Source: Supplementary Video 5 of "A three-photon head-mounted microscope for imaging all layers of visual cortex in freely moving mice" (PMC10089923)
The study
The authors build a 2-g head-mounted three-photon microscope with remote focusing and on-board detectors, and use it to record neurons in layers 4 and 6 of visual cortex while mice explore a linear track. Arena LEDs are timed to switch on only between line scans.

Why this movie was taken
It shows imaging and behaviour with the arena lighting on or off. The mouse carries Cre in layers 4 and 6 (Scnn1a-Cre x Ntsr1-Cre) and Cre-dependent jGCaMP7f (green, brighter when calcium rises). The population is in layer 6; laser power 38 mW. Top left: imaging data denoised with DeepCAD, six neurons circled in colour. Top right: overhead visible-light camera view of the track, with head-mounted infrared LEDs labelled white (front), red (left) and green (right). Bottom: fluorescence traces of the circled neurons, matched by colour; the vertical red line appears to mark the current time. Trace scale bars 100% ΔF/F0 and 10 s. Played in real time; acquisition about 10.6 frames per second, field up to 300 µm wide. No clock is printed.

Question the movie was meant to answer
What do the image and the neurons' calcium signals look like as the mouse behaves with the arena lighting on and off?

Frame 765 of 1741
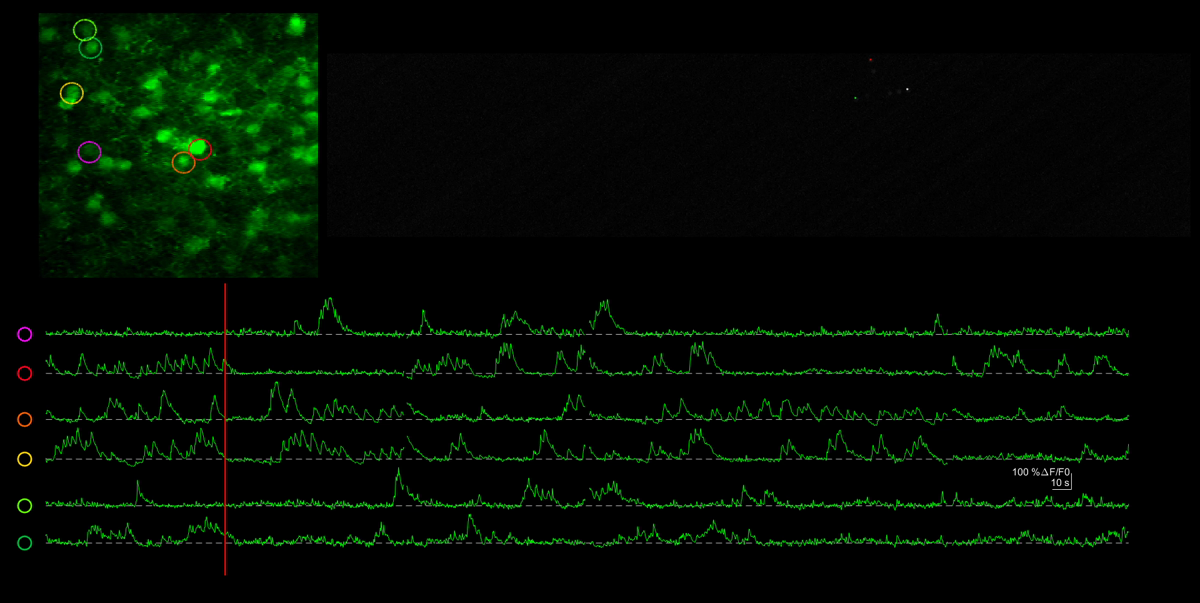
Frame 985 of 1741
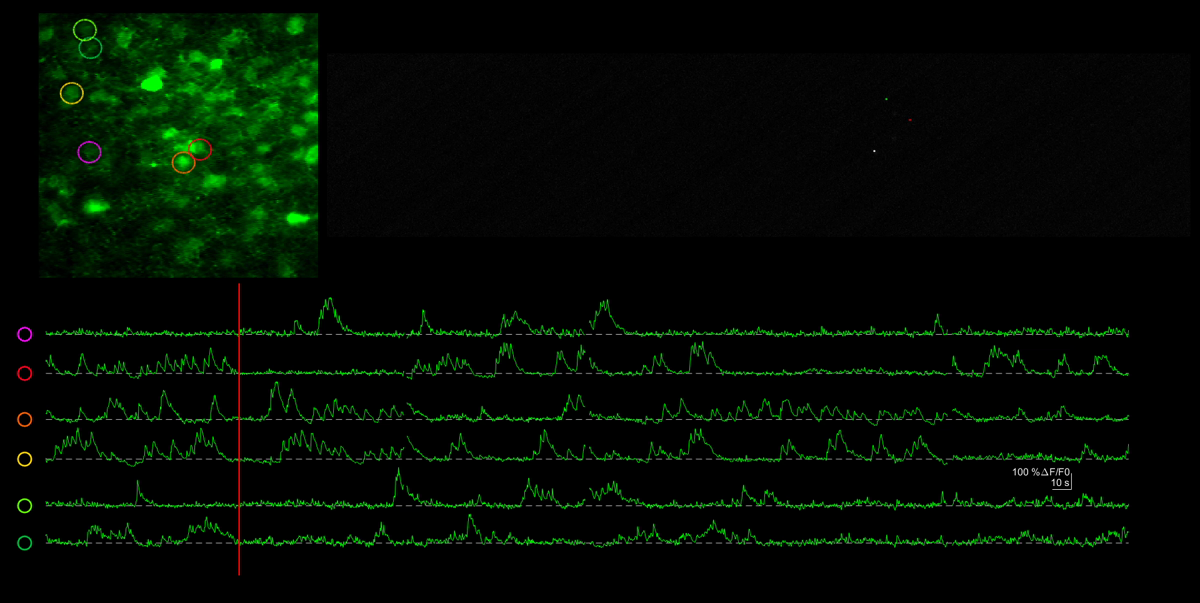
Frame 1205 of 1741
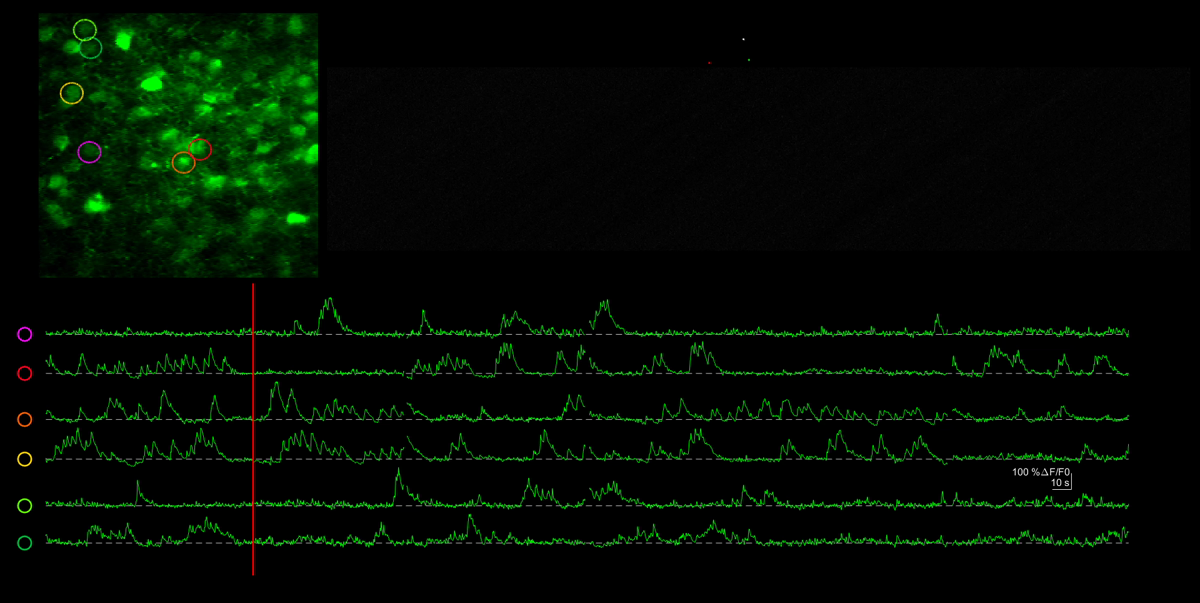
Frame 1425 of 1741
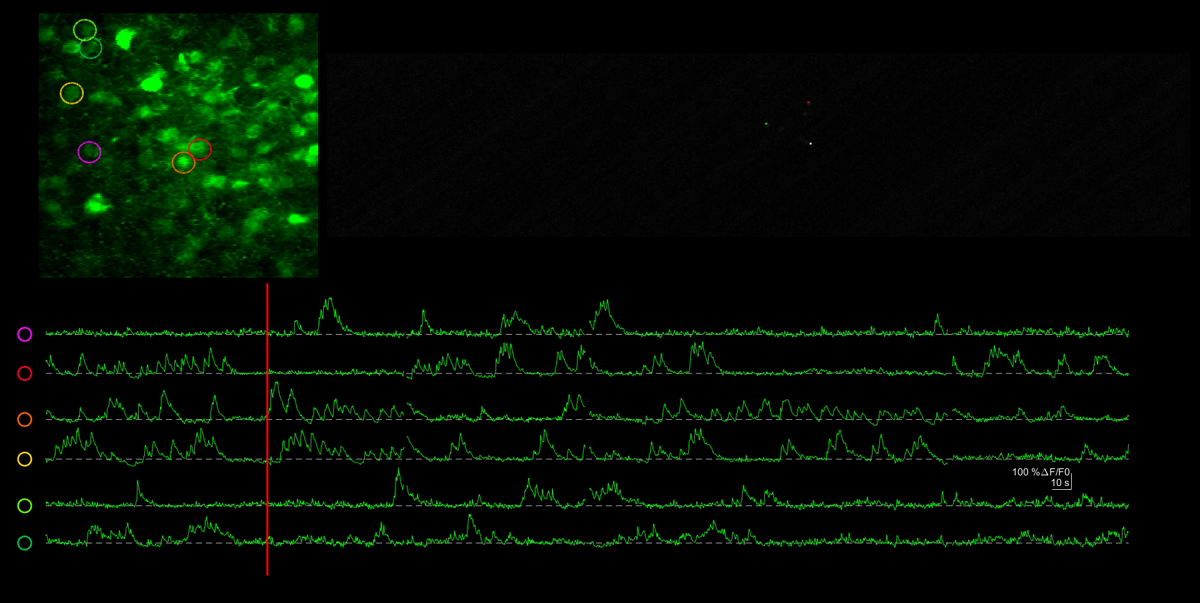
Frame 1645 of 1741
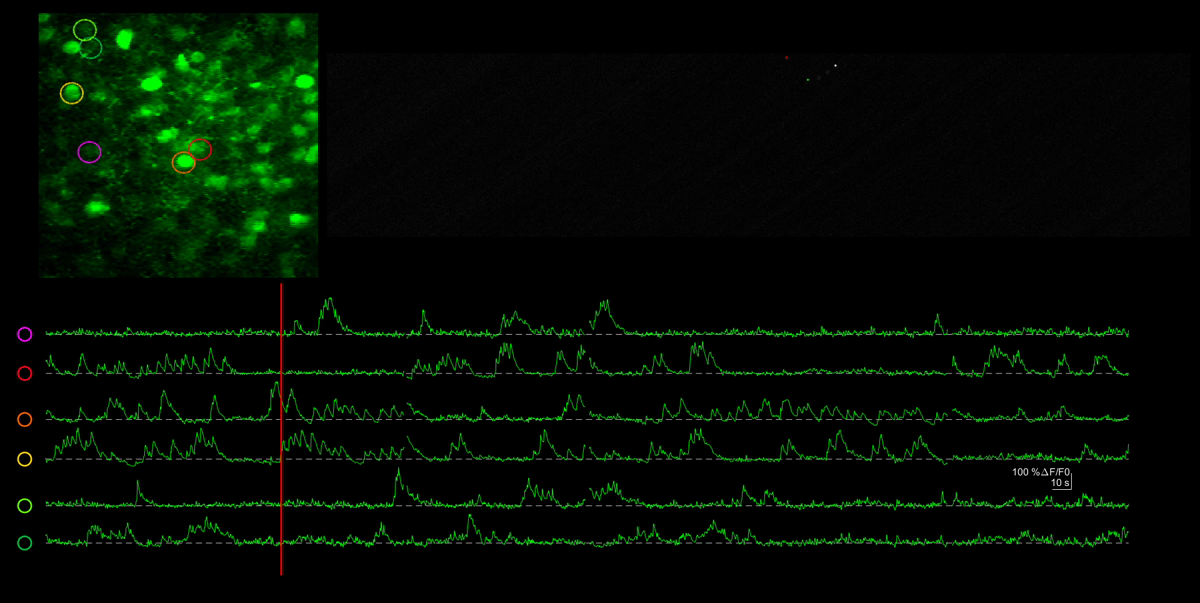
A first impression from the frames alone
Three unringed neurons switch on one after another in darkness and hold long plateaus. Seen: these somata brighten at just over 1 s, from about 2.5 s, and over about 3-6 s after lights-off, then remain bright for many seconds while the mouse turns and walks. Established: jGCaMP7f dims far faster than this, so a real plateau needs repeated firing or maintained calcium. Inference: they could be neurons suppressed by light, released from inhibition, or driven by a state that outlasts single movements. The spread of onsets argues against one shared focal jump. The third soma also glowed at the movie's start in light, which weakens exclusive dark preference. A slow axial shift bringing bright somata into focus remains the main rival.

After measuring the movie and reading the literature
Deep visual neurons that turn on in darkness
After the lights go out, three nerve cells deep in a freely moving mouse's visual cortex brighten within about six seconds and stay bright to the end of the clip, and the source paper already plots cells that behave this way in what is very probably the same recording.

What cannot be tested comes first: there is one light switch in this clip, no structural channel, and no usable second movie, and my tracking of the head LEDs failed twice.

Within those limits the first reader saw correctly. After lights-off, 3 of 3 named somata brighten, at about 1.2, 3.2 and 6.2 s, and are still bright when the clip ends 32.6 s into darkness. The left one was also fairly bright at the start in light, and its centroid shifts by about 4 px, so a neighbour may contribute.

An automatic recount on 51 spots finds sustained step-ups in 4 at the switch, against 0-1 at test times in light and 1-2 later in dark. The left soma is not among them, and 2 of the 4 pass a strict test of holding to the end. Two results weaken the link to darkness. Video 3, with no lighting information, reaches 7 of 96 at one arbitrary time, almost the same fraction. Plateaus of at least 8 s also begin in light (4 in 24 s). My first count suggested that cells also switched off together; the recount gives 1 of 51, so I withdraw that.

The plateaus are partly flattened by display clipping, but unclipped pixels keep the rise. A focus change is not excluded by the pixels: pattern correlation drops, sharpness and mean brightness rise slightly, and the three somata look larger. Lateral drift is at most 0.1 px, and onsets are staggered.

The paper's figures carry the case further. The movie's red and yellow traces match Fig. 5b traces i and ii, so this is very probably the session of Fig. 5a. There, dark-preferring neurons come on at staggered times, last tens of seconds, and dark activity returns in the second dark epoch; trace iii does this in 2 of 2 epochs with inferred spikes. That is hard to explain by drift or chance. Supp. Fig. 10 shows no systematic offset at light switches.

The source text already describes L6 neurons that are sparse in light and active in darkness, in the section citing this video. I could not assign the three somata to rows of Fig. 5a; trace iii starts too late to be one of them. What remains new is only their latencies and durations at one switch. The cause (release from inhibition, vestibular drive or arousal) is untested. The observation is real, and it is in the source paper.

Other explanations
1. Slow axial shift (about 10% as main cause). For: masked pattern correlation is 0.77-0.83 within light and 0.75-0.80 between light and dark after 5 s, with dark-dark 0.75-0.85; masked sharpness rises slightly (0.54-0.58 in light, 0.57-0.63 from 5 s of dark); whole-field pattern correlation falls from about 0.95 to 0.83-0.85, and mean brightness climbs from about 50 to 59; half-maximum areas of A, B and C grow about 1.5-1.7 fold (clipping also does this). No structural channel is shown. Against: lateral drift at most 0.1 px; staggered onsets; some cells dim; Fig. 5a,b traces return to baseline and rise again in the second dark epoch.
2. Coincidence with ordinary activity, behaviour or arousal (about 15%, contributor or cause). For: n = 1 switch; Video 3's maximum 7 of 96; plateaus also begin in light. Against: the recurrence in Fig. 5a,b; the paper reports equal mean speed in light and dark.
3. Stray-light or detector step (under 2%). Against: no jump in mean intensity at the switch (50.3 to 49.5), cell-specific delays over 1 s, Supp. Fig. 10.
4. Clipping or denoising making the whole plateau (under 5%). They flatten A; unclipped pixels keep the rise.
5. Permanently bright, indicator-filled cells (about 2%). Against: clearly dimmer before the switch.
Rivals overlap, so these do not sum to 100%.

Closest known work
Nearest, opened: PMC10089923 (the source): same phenomenon, very probably the same session. Left as new: only latency and duration values for three somata at one switch.
PMC5896233 (opened by passages): vestibular input to V1 L6 neurons in darkness; head-fixed, no lights-off plateau in the passages read.
PMC12541342 (opened by passages): V1 vestibular responses in the dark; head-fixed. It cites Bouvier et al. 2020 (PMC7666077), which I could not open: a lead only.
PMC13345954 (opened by passages): same line of microscope, lit and dark imaging; no lights-off plateau in the passages read.
PMC12893793 (opened, no keyword match): mean-luminance coding.
PMC5037916 (abstract only): V1 responses to luminance changes.

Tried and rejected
Clustering of step-downs at the switch: withdrawn after the per-cell recount (1 of 51). "Sharpness unchanged": corrected, it rises slightly. Matching A, B or C to Fig. 5b iii: onset does not fit. Movement coupling: LED tracking failed in checks, with large jumps in 18% of frames. Stray-light step and lateral drift: none found. Seven literature searches: nothing closer than the source.

